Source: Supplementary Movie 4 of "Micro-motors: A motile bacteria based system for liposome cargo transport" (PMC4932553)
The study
The authors mix motile E. coli (strain RP437, grown at 32 °C to keep flagella) with synthetic liposomes of three size classes: SUVs (100-200 nm), LUVs (1-2 µm) and GUVs (about 10-20 µm). The liposomes contain DOPC, cholesterol and gangliosides, glycolipids used as binding sites for bacteria, plus a rhodamine lipid. The authors test how bacteria and liposomes interact and how the complexes move.

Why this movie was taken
It is the GUV case, to compare with bacteria alone and bacteria with smaller liposomes. It is filmed by optical (non-fluorescence) microscopy in chemotaxis buffer in a closed chamber, so grey levels do not report a marker. Coloured dots, lines and numbers are overlays from manual tracking in ImageJ, not part of the sample; the paper does not say what each number marks. Contrast was enhanced. Single panel, 40 frames; frame interval not stated. Scale bar 5 µm.

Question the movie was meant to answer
How, if at all, do a giant vesicle and the bacteria attached to it move?

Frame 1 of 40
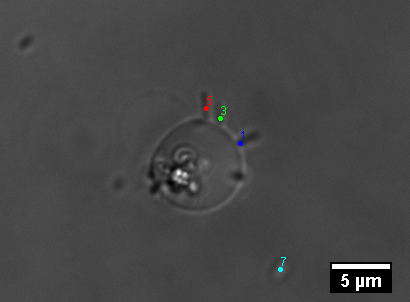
A giant unilamellar vesicle, a fluid lipid bilayer around a water-filled lumen, sits among E. coli of a motile strain and appears to carry several of them on its surface. It is about 8 µm across, several times a cell's length, and its nearly circular outline suggests a membrane that is not grossly deformed. The refractile cluster inside is probably trapped smaller vesicles or lipid aggregates, and a faint arc beside it may be a second vesicle out of focus.

E. coli swims by rotating a bundle of helical flagella, in runs broken by tumbles. The membrane's gangliosides are intended as binding sites for the bacteria, but this unlabelled image shows only contact, not the bond. Three rods meet the upper membrane end-on and project outward, the middle one much fainter, and other dark bodies touch the flanks. Their flagella are not resolved. A few other cells lie apart from the vesicle.

A swimming E. coli typically generates about half a piconewton of thrust [PMC9407364], enough in principle to push a free sphere this size at several micrometres per second. Cells pointing in different directions would partly cancel, and a nearby surface would add drag. Because the bilayer is fluid, attached cells might also slide along it rather than tow it. One frame cannot distinguish these outcomes, or show whether the attached cells are swimming.

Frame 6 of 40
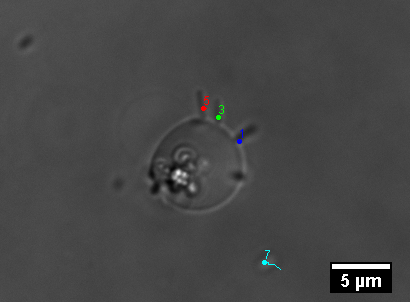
The vesicle stays put while the cells on its upper side move, so their motion is not yet being passed on as towing. Neither the membrane outline nor the lipid cluster inside shifts or turns by more than about 0.1 µm, and the bodies on the vesicle's flanks hold their places. The right-hand rod moves most: its base shifts about 0.4 µm along the rim toward the vesicle's top, partly in one early step, and its outer end follows by a little over 0.5 µm. A cell that merely pivoted would keep its base in place, so its attachment has probably slid in the fluid bilayer. The uppermost rod shifts the same way, its outer end by about 0.4 µm and its inner part by slightly less, and the faint middle rod by under 0.2 µm. Flagellar torque, local flow or Brownian motion could explain such small shifts.

The separate tracked object below the vesicle, probably an out-of-focus cell, travels about 1.5 µm, which shows the surroundings allow movement. The vesicle may be held by the chamber surface, or the cells may push too weakly or in opposing directions.

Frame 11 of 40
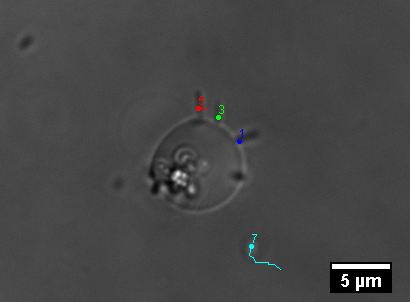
The vesicle remains stationary while its attached cells only wobble, so any thrust they make is still not becoming transport. The right-hand upper rod rocks back and forth about its base, ending some 15° flatter with the base only about 0.1 µm from where it was, so this time pivoting at a held pole explains it better than sliding along the bilayer. The uppermost rod becomes more upright with only a few tenths of a micrometre of displacement, and the rod between them keeps its place. The back-and-forth is probably thermal jostling or weak flagellar torque on a flexible attachment; sustained propulsion should give a steadier bias.

The lipid cluster moves by only about 0.1 µm and the right flank body not at all, so the vesicle does not visibly rotate either. Two cells lying apart from the vesicle have also not moved, so they are probably stuck to the chamber surface, making surface adhesion of the vesicle plausible too. The tracked object below, by contrast, travels nearly 2 µm and turns by roughly a right angle; slow swimming or Brownian drift could both explain it.

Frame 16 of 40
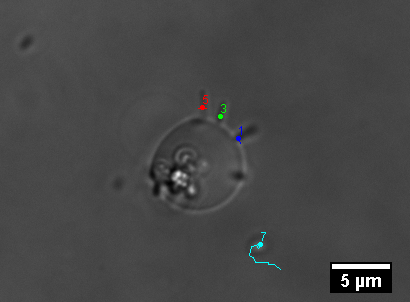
The attached cells still fidget on a vesicle that goes nowhere, and their motion looks more like constrained jitter than propulsion. The right-hand rod, which had flattened, swings steeper again by roughly 10° and then largely holds that angle, while its base advances about 0.2 µm toward the vesicle's top. The uppermost and middle rods move the opposite way, each by about 0.3 µm back toward an earlier position. Neighbours moving in opposite directions on a still vesicle cannot be riding on a rotating one. Such reversals fit cells on compliant attachments under thermal motion; weak flagellar torque that changes direction cannot be excluded. The rod on the left flank also turns by roughly 10°, its free end swinging toward the vesicle's underside. The membrane outline, lipid cluster and right flank body stay fixed, so the vesicle shows no visible net translation or rotation in response.

The object below now doubles back, drifting about half a micrometre toward the right before zigzagging in steps of a few tenths of a micrometre, for a net gain of only about 0.8 µm. This weakens the slow-swimming reading and favours Brownian drift, probably of a non-swimming cell or small particle. It is therefore a poor gauge of how hard the attached bacteria might push.

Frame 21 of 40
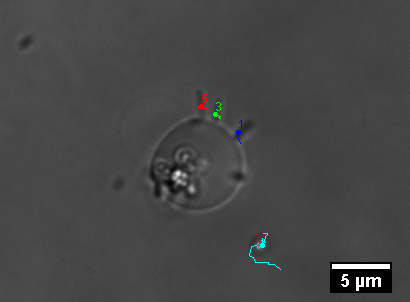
All three upper bacteria now lean or shift toward the vesicle's top while the vesicle itself stays still. The right-hand rod steepens by roughly 15°: its outer end swings about 0.4 µm, but its base advances only about 0.1 µm, so it mainly pivots. Its hand-placed marker moves about half a micrometre and overstates the slide. The middle rod shifts bodily by about 0.3 µm, mostly in one step, and both then nearly hold their new positions. The uppermost rod briefly moves that way too, then partly returns.

The lipid cluster and right flank body stay put, so whole-vesicle rotation cannot explain this. Binding sites diffusing in the fluid bilayer could move the middle rod, while the right-hand one shows that pivoting continues alongside. The shared direction, with all three displaced in the same frame, may reflect local flow or chance, and does not establish swimming. If cells do slip, some thrust would be spent on membrane flow instead of towing.

The rod on the left flank keeps turning, by about another 10°, until it hangs beside the vesicle. The object below jitters with almost no net displacement, which is consistent with Brownian motion.

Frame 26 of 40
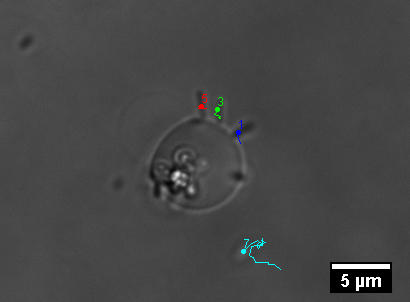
The vesicle remains immobile, and the attached cells still pivot and slip without towing it: membrane outline, inner lipid cluster and right flank body keep their places. The right-hand rod's outer end swings some 15-20° flatter, then partly returns, while its base now advances about 0.2 µm toward the vesicle's top. The base thus catches up with the earlier tilt, as if a leaning cell had slowly dragged its attachment along the fluid bilayer. The uppermost rod barely moves.

The middle rod's marker jumps about half a micrometre outward from the membrane, mostly in one step, but the cell does not lift off. The rod itself slides or leans about 0.2-0.3 µm back toward the right-hand rod, undoing its previous shift, so the marker was simply placed farther along it. A shift so soon reversed looks like diffusion of the attachment, or rocking, more than directed motion.

The untethered object below travels about 1.7 µm, mostly in three similarly directed, lengthening steps. I leaned too strongly toward Brownian motion: intermittent swimming or local flow is again possible.

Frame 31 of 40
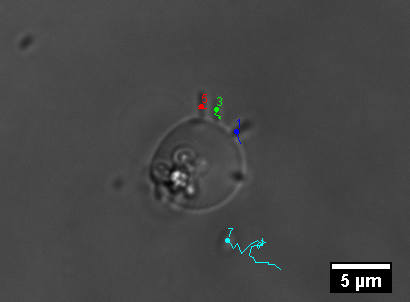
The vesicle still does not move, and its attached bacteria keep shifting on it, although the hand-placed markers on the uppermost and middle rods hardly change. The middle rod moves about 0.3 µm at its base and 0.4 µm at its outer end toward the uppermost rod, reversing its last excursion. The uppermost rod swings 0.2-0.3 µm away from the vesicle's top and back. The right-hand rod steepens by a few degrees to 10°, with larger swings on the way, while its base edges a further 0.1-0.2 µm toward the top. Cells rocking on compliant holds with some slip in the fluid bilayer would behave this way.

The membrane outline and right flank body keep their positions, and the lipid cluster moves by less than 0.1 µm. The rod on the left flank loses contrast and its inner part can no longer be made out, probably because the cell tilts out of the focal plane; it has not visibly detached.

The untethered object below gains about 1.7 µm by a zigzag route, coming to about 3 µm from the membrane without touching it. Its continued leftward progress suggests drift or weak swimming with superimposed jitter, but a random walk could still look like this. The approach is not evidence of attraction to the vesicle.

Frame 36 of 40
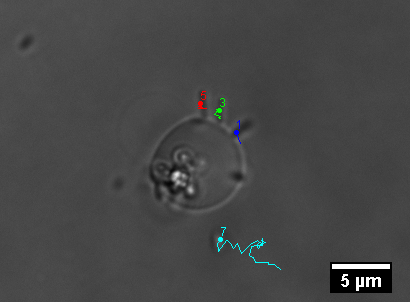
The vesicle is still not being towed or turned, and the bacteria on it keep rocking in place. Its membrane outline, inner lipid cluster and right flank body hold position, and the faded rod on the left flank does not move further. The right-hand rod briefly tips flatter and then swings back, its base wandering about 0.2 µm and ending within about 0.1 µm of its start, the reversible motion expected of a cell held near one pole. The middle rod shifts about 0.3 µm away from the uppermost rod late in the interval, mostly in one step, and this time marker and cell agree; it undoes the rod's previous move. The uppermost rod moves about 0.2 µm the same way, while its marker instead steps outward along it. These shifts show neither detachment nor sustained sliding in the bilayer: they go back and forth, as thermal motion of a loosely held cell would.

The untethered object below first moves away from the vesicle, including one step of roughly 0.9 µm, then reverses, ending only about 0.6 µm from its start. This interrupts the leftward progress I read as drift or weak swimming and swings back toward Brownian motion, though a tumbling swimmer could also reverse. Its turn away, without contact, gives no sign of capture by the membrane.

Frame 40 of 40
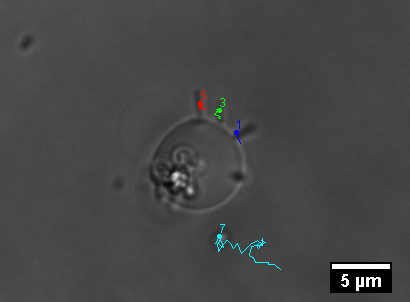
The movie ends with the vesicle as it began, a stationary platform on which bacteria wobble and slip. Over the last frames the membrane, lipid cluster and right flank body hold still. The right-hand rod slides back about 0.3 µm along the rim, away from the vesicle's top, base and outer end together, and lies slightly flatter. The uppermost rod moves about 0.4 µm the other way, away from its neighbours. Neither marker follows, so the hand-placed tracks miss real motion.

Over the whole movie the right-hand rod has crept up to about 0.9 µm along the rim and then given part of it back, for a net shift of about 0.6 µm; its marker suggests a steadier 1 µm. The gap between it and the middle rod has closed by about 0.7 µm. Attachments that move relative to each other while the right flank body stays fixed cannot be explained by vesicle rotation, which strengthens the case for slip in the fluid bilayer, alongside pivoting.

The untethered object makes back-and-forth steps of about 0.7 µm for almost no net gain, more like Brownian motion than swimming.

The system thus shows attachment without towing. Surface adhesion, opposing or absent thrust, and slip remain possible causes; the movie cannot separate them.

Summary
A fluid bilayer can hold bacteria without travelling with them. Here, a vesicle 8 µm across carries at least three upper rods, seemingly attached end-on, and its centre shifts by less than 0.1 µm from frame 1 to frame 40. The rods pivot and slip. The right-hand rod creeps up to about 0.9 µm along the rim by frames 31-37, then slides back to a net 0.6 µm. The uppermost rod wanders back and forth and ends about 0.5 µm from its start. The middle rod moves 0.3 µm at a time but nearly cancels its moves; the outward jump of its marker in frames 21-26 is a tracking artefact.

The right flank body is fixed, but the left one turns by some 25-35° between frames 1 and 21, then fades, and the lumen cluster drifts by roughly 0.4 µm. The vesicle is therefore stationary without everything in or on it being frozen.

An untethered object, possibly a cell, wanders to a net distance of about 6 µm, fastest in frames 1-11 and 21-31, with reversals between and afterwards. Its propulsion remains unresolved.

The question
Partly answered. This vesicle does not visibly translate or rotate as a whole: its outline and right flank body match in frames 1, 11, 21, 31 and 40, and it moves no more than two cells apparently stuck to the chamber. Its attached bacteria rock about held ends, and at least one slips along the membrane (frames 1, 31 and 40). The movie thus shows apparent attachment without towing.

It does not show why. Adhesion to the chamber, opposing or absent thrust, and membrane slip all remain possible, because flagella are unresolved and the frame interval is unstated. One vesicle also cannot show that giant vesicles in general are too large for bacteria to move: in other work, E. coli enclosed in membrane tubes propelled vesicles of about 10 µm radius at about 1 µm per second, in chambers treated to prevent sticking [PMC9407364].

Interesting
1. Attached cells move relative to each other on a still vesicle. The gap between the right-hand and middle rods closes by about 0.7 µm while the right flank body stays fixed, so binding sites probably slide in the bilayer. Local flow in fluid membranes can dissipate stress that would otherwise move the vesicle, as shown for a particle driven inside one [PMC12931262]. Fairly sure of the relative motion, less sure that thrust drives it, since the slides reverse. Test: track both poles at known intervals, comparing fluid with gel-phase membranes and motile with paralysed cells.

2. The clearest upper rods project outward instead of lying flat. Adhesion may be concentrated at a pole, or flagella may press cells end-on; for a different E. coli, flagella and their motility increased adhesion to giant vesicles [PMC7494831]. Low confidence, because cells lying flat over the vesicle are harder to see. Test: label flagella and adhesins, and compare motile, paralysed and adhesin-deficient cells on vesicles with and without gangliosides.

3. The vesicle seems stiller than thermal motion would allow. The free object's steps, if Brownian, predict a typical spread of about 3 µm over the movie; if it were about 1 µm wide, a free 8 µm sphere should wander roughly 1 µm, over ten times what is seen. Surface adhesion is therefore likely, though drift or swimming of the object, which went about twice as far as its steps predict, would undermine the comparison. Test: image bare vesicles in passivated chambers, with interference imaging of the contact zone.

